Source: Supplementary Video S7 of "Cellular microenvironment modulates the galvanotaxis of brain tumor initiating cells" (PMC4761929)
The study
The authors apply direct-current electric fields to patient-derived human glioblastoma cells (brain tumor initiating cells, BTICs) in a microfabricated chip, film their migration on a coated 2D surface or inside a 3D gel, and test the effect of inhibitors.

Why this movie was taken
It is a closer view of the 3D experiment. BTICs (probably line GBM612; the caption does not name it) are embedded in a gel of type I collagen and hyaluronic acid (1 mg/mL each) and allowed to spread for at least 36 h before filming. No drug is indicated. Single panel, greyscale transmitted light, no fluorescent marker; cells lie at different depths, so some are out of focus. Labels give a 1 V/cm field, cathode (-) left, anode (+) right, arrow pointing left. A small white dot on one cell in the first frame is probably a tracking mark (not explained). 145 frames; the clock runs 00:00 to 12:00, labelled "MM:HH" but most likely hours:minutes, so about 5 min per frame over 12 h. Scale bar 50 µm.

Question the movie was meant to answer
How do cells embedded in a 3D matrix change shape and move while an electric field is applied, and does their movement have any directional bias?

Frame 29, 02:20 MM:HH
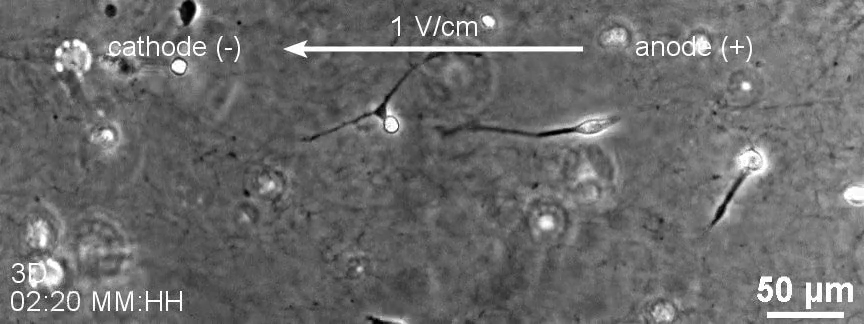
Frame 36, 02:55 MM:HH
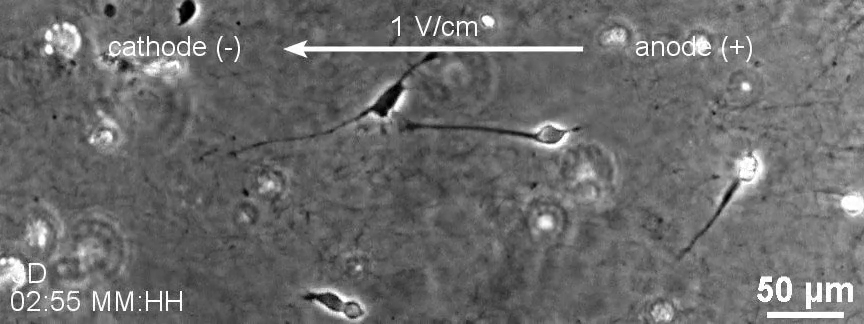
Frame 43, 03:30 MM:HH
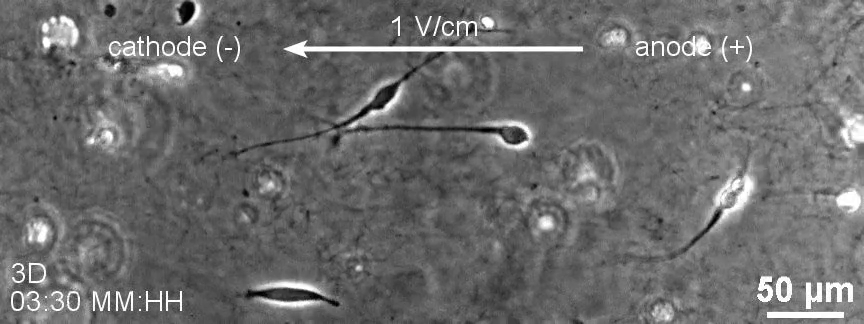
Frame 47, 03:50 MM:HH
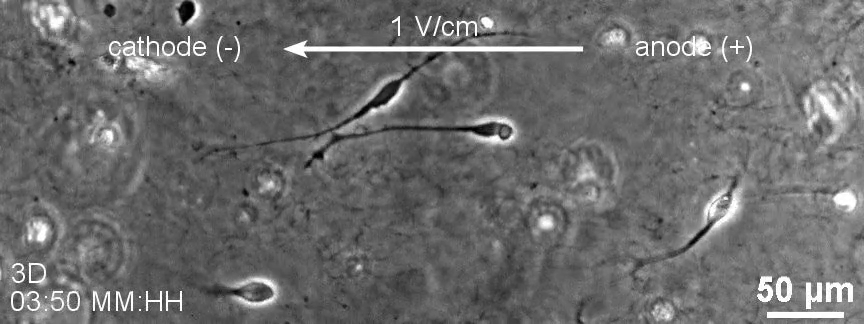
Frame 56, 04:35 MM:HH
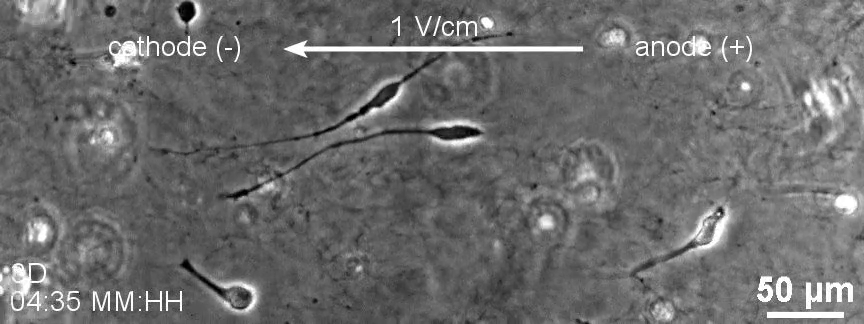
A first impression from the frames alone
Cathodal direction is laid down hours before the body moves. Seen: three cells keep the body nearly parked while a process grows. The marked cell's cathodal process lengthens from about 02:00 and its body travels only after about 05:45; the round cell at the anodal edge stays put from roughly 02:40 to 05:20 while its blurred cathodal process lengthens, then its body advances; the partner holds a process for about two hours before its body enters. From 06:30 to 12:00 the marked cell's front reaches little farther cathodeward in net terms, while its body covers roughly 200 µm. Inference: the field may act mainly on process outgrowth, with the body later reeled in along a route already chosen. Body tracks would then report the field response with a long delay and could make a current response look like an old decision.

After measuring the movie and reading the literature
Tumour cell arm grows while body waits
In one of five tracked brain tumour cells in a gel, an arm clearly grew toward the negative pole for hours while the body stayed still, and the body left 10-20 minutes after an opposite arm was lost; other cells kept moving or dropped a long arm, so an early arm does not fix the route.

First, what cannot be tested: these films have no field reversal, no field-free control and no cut processes. Whether the field directs outgrowth, and why a soma waits, stay open.

Glioblastoma cells in a collagen/hyaluronan gel extend one long process and bring the soma up behind it. The first reader saw three parked somata with growing cathodal processes and proposed that the direction is fixed hours before the body moves.

The pattern is clear in one of the five cells I tracked. The marked cell's soma moved 0.1 µm between frames 38 and 66 and then 142 µm at 0.55 µm/min, leaving at about frame 70, while its cathodal tip had advanced since about frame 25. Drift and splicing do not explain this. The edge cell's soma also waits, but its process is out of focus and a focus change spoils its length. The former partner creeps, with a process that first ran across the field. The marked cell's later neighbour covers at least 12 µm in every half hour to frame 71, and the bottom cell only slows. In steady movers the hours between tip and soma are just length over speed.

The marked cell also had an opposite process from frame 1. Its near part was gone by frames 67-68, 10-20 minutes before departure. I infer a tether, at about even odds. A S6 cell sped up from 0.09 to 0.37 µm/min as it parted from an old process, but it had started before parting. Other evidence goes against a general rule: the edge cell waits without a visible rear, three cells move with short rears attached, and one S6 cell lost its opposite process and rounded up. The neighbour's arrival coincides with departure and is not excluded.

The route is not fixed either. The marked cell's front fell back and regrew elsewhere. The S6 cell followed a process down and anodally for about eight hours, then left cathodally along a new one and shed the old one as a thread.

The source paper already states that protrusion toward the cathode is followed by contraction of the cell body and plots soma tracks only. Glioma cells elsewhere swap processes at field onset and reverse within two hours; neurons do the same two steps. Its statement that 3D cells lack trailing processes does not fit the marked cell.

Verdict: the waiting is real in one cell, familiar in kind; the early, binding decision is not supported.

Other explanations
1) Strong form, route chosen hours earlier and later completed: about 10%. For: the marked cell's soma follows its process for about 140 µm. Against: its own front retracts and regrows elsewhere; the partner redraws its process and takes one fork; the neighbour redirects its process at about frame 97 and loses that branch by about 124; one S6 cell abandons a long process; in published 3D glioma films, processes swap and cells reverse within 2 h.
2) Weak form, field acts first on process outgrowth and soma displacement lags: about 50%, untested. In steadily moving cells the tip-to-soma lag is length over speed (about 130 µm / 0.55 µm/min = 4 h), not a decision delay.
3) Soma triggered by leading-process length or tension, as in neurons: about 30%, compatible with the best explanation; not measured.
4) Contact: the neighbour's soma draws alongside at about frames 66-72, at the time of departure: about 15%, not excluded.
5) Splice, drift or focus: under 5% for the marked cell; material for the edge cell's process length.

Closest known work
Nearest: PMC9498326 (opened at passages), glioma cells in 3D collagen under a field. Same: long leading processes direct the whole cell. At field onset a cell's leading and trailing processes swap; field reversal reverses migration within 2 h recordings. Differs: anodal, other cells; no hours-long park in the passages read. It speaks against the strong reading.
PMC4761929 (opened; source): same sequence stated, not timed.
PMC11790904 (opened at passages): neurons; leading process determines the route, soma translocation follows, reportedly at a threshold length. Same logic, no field.
PMC6863396 (opened at passages): rear retraction as a regulated step in 3D cancer cell migration; no field, minutes scale.
PMC7490296 (abstract only): review of the two-step cycle. PMC6503361 (opened, search words not found).
Left as new: the timing of rear loss and soma departure in one S7 cell, and shedding of a long process in one S6 cell.

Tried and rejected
Splice at frames 64-67: rejected. Drift: rejected. Merged soma track after frame 72: discarded and replaced. First rear-process null used the same frames as its reference; repeated with a separate reference, result holds but shows a gradual fade of the outer segment and a 10-20 min gap, so 'left at once' was withdrawn. General claim that any trailing process blocks the soma: rejected by three cells. S6 second bottom-left cell as a shedding case: rejected, it rounds up and its process beads, perhaps dying.

